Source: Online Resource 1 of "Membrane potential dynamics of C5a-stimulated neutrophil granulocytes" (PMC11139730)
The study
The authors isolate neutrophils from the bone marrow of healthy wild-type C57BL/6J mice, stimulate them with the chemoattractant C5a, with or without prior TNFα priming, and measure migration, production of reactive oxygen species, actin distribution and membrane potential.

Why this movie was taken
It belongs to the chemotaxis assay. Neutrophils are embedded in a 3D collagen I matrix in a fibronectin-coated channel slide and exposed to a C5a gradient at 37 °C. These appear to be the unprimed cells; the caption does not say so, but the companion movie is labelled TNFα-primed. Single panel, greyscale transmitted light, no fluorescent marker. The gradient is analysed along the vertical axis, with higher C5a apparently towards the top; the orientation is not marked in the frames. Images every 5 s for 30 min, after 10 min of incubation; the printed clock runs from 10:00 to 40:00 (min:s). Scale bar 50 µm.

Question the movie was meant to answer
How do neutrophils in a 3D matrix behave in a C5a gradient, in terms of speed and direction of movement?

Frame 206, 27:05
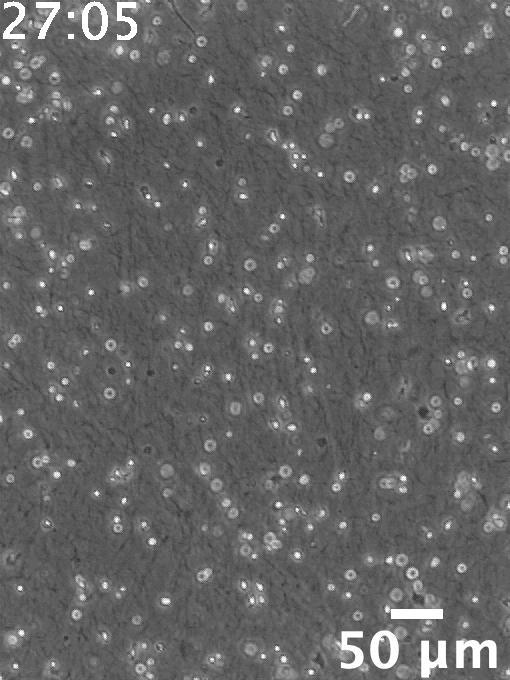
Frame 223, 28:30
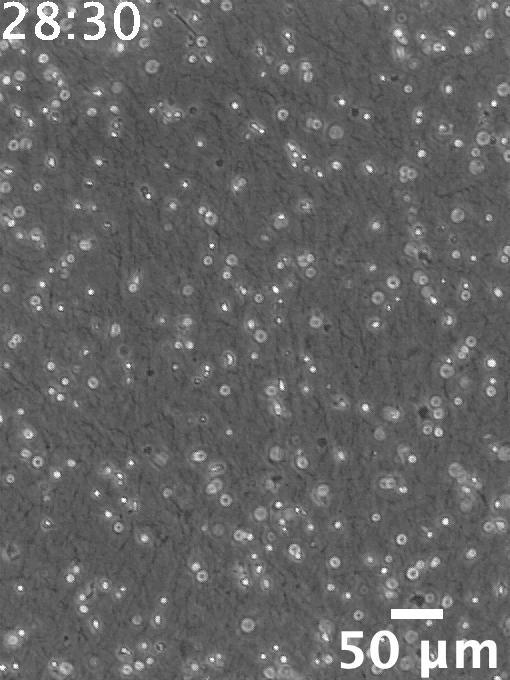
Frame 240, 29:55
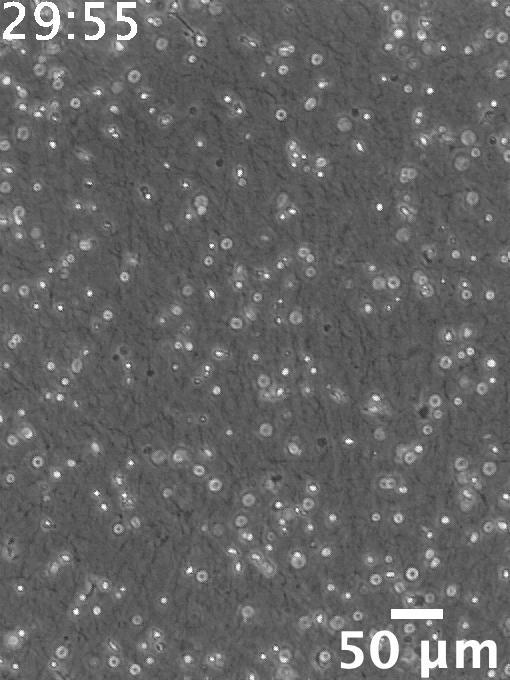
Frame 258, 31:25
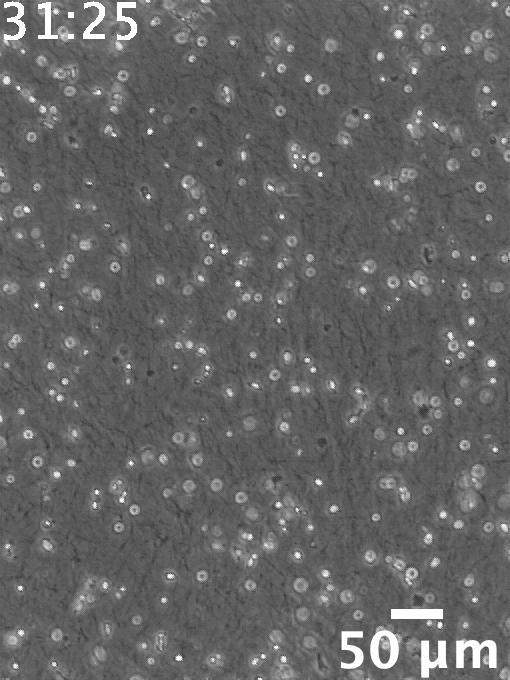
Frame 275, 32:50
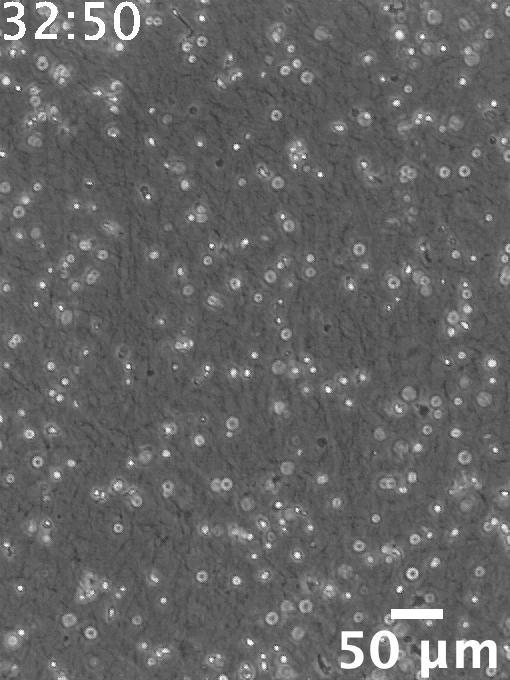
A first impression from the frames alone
The long wrong-way neutrophil appears to park at the end of its retreat and stay there. The notes follow this cell retreating about 56 µm from 28:30 to 32:50 and slowing by 34:15. In the later sheets a ring-like cell stays at the end point of that path from about 34:15 to 40:00 while neighbours climb past it. The site looks empty at 28:30, although a pale disc lies over it around 30:30-31:25. This suggests a motile-to-parked switch, the reverse of a late start. Before the retreat, the same cell may have belonged to the small group that climbed around 25:40-27:05, which would give climb, sidestep, retreat and arrest; that earlier link is weaker. Receptor desensitisation, loss of polarity or a dead-end pore could cause the arrest (inference).

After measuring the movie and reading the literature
Wrong-way neutrophil stops travelling but keeps jiggling
One neutrophil that crawled about 70 µm away from the presumed attractant source then stayed within a few micrometres of one spot, still jiggling, until the movie ended, and such stops were not shown to be commoner after wrong-way runs than after forward ones.

Two things cannot be tested: why the cell stopped, and whether it would have restarted. One test the first reader asked for, whether stops follow wrong-way runs more often, came out against that idea.

The event itself is real (1 cell). A ring-like neutrophil emerges from overlapping cells near 27:05, passes over a stationary bright spot and moves about 72 µm down the field, away from the presumed C5a source, at up to 16.5 µm/min. It stalls once, makes a last short descent and from about 34:30 to 40:00 stays within a few micrometres. A kymograph shows one continuous trace bending to horizontal while neighbours climb across it. The site held no stationary ring before; the pale disc seen there at 30:00-31:30 is another cell that climbs away. Drift is excluded. A brief overlap at frames 262-269 leaves a small chance of an identity swap.

'Parked' needs qualifying. The cell still steps 0.70 px per 5 s, against a median of 0.07 and 95th percentile of 0.35 px for 165 confined objects measured alike; none of 13 ring-like objects exceeds 0.3 px. Straightness falls from 0.89 to 0.10, and it creeps about 5 µm in total, partly back up. This looks like a living cell that has lost persistence, not an inert one.

Automated tracking offers 29 candidate stops in this movie: 17 after climbs, 8 sideways, 4 downward. 22 of the 29 later left; of the 5 lasting as long as the focal cell, 3 left. Per track, stops follow 5/35 downward and 17/192 upward runs (p = 0.35), and 9/35 against 24/100 in the TNFα movie (p = 0.82). A window-based count gave p = 0.048, but its windows repeat cells and other versions gave 0.08 and 0.52. The tracker missed the focal stop itself and can swap identities, so these counts are rough.

The favoured reading is an ordinary active pause (about 60%). Contact with the coated surface or a tight pore is the main rival (about 20%): the cell's focus changed before stopping, and the paper finds near-complete immobility on 2D fibronectin at 60 nM C5a (Fig. 2). The climb before the retreat is unresolved.

The source paper plots whole tracks and population means (Fig. 4) and, in the parts read, describes no pauses or reversals. Movement away from C5a and final stops are known from microfluidic mazes (PMC5789854). What remains new is one well-traced example in 3D collagen.

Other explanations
(1) Arrest specifically follows wrong-way runs (about 5%). Per track, main movie: 5/35 down, 17/192 up, 8/97 side, p = 0.35; TNFα movie: 9/35 down, 24/100 up, 17/81 side, p = 0.82. Per run window, main movie: 4/32 down against 17/434 up, p = 0.048; down plus side 12/153 against 17/434, p = 0.08; all arrests 4/32 against 38/434, p = 0.52; TNFα movie 6/40 against 23/168, p = 0.80. Windows repeat cells, so the one nominal p value is not safe; adding the focal cell (5/33, p = 0.014) is circular. Few down tracks: a modest bias cannot be excluded. (2) Touching the fibronectin-coated surface or a tight pore (about 20%). For: dim disc becomes a sharp ring before the stop, suggesting a depth change, and 60 nM C5a on 2D fibronectin nearly abolishes chemokinesis (0.4 µm/min, Fig. 2). Against: cell is round and restless; surface position unmeasured. (3) Receptor desensitisation or death (about 5%). Jiggling and neighbours climbing past speak against death; desensitisation is untested here. (4) Contact with the grainy disc triggered the stop (about 5%): one coincidence, and the cell moved a few µm further. (5) Identity swap at 262-269, or continuing motion mainly in depth (about 5%): ring profile is fairly steady over 296-340.

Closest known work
Nearest: PMC5789854 (opened, passages): human neutrophils in mazes, scores distance migrated before a final stop with C5a, IL-8, LTB4 and fMLF, and cites work showing C5a elicits movement both towards and away from the source. Same: wrong-way movement and stopping under C5a. Left as new: one mouse cell in 3D collagen shown doing both in succession, with its motion in place measured. PMC3526591 (opened, passages): 3D collagen, IL-8; motile fraction per 10-min interval. PMC9038224 (opened, passages): review of neutrophil arrest and GRK2 desensitisation, minor effect on C5a receptors. PMC5507070 (opened, passages): stopping mechanisms, plateau linked to temporal gradient stabilisation. PMC7506047 and PMC13673283 (same lab, opened, passages): same kind of assay, population measures. PMC9232129 (opened, passages): unlabelled tracking in collagen, about 5 µm/min apparent speed even for beads in that system. PMC4320071 (opened, passages): CXCL8 in 3D collagen, no stop-go analysis seen.

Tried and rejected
Drift, scale and repeated frames: clean. Late ring as an older stationary cell: rejected. Fixed-window centroids were contaminated by crossing cells; the 'small ring' reference also, so jitter was redone on 165 objects with one method. Population tracking (1926 and 1970 tracks) recovers the expected bias (82% of moving displacements up in main, 70% in TNFα) but fragments in crowding, split the focal track and missed its arrest as an event. It therefore failed on the one known case: candidate counts come from an incomplete sample with possible swaps. Direction-dependent arrest: not supported once counted per track. Earlier climb of the same cell: unresolved. Untestable here: cause, depth, restart of the focal cell.

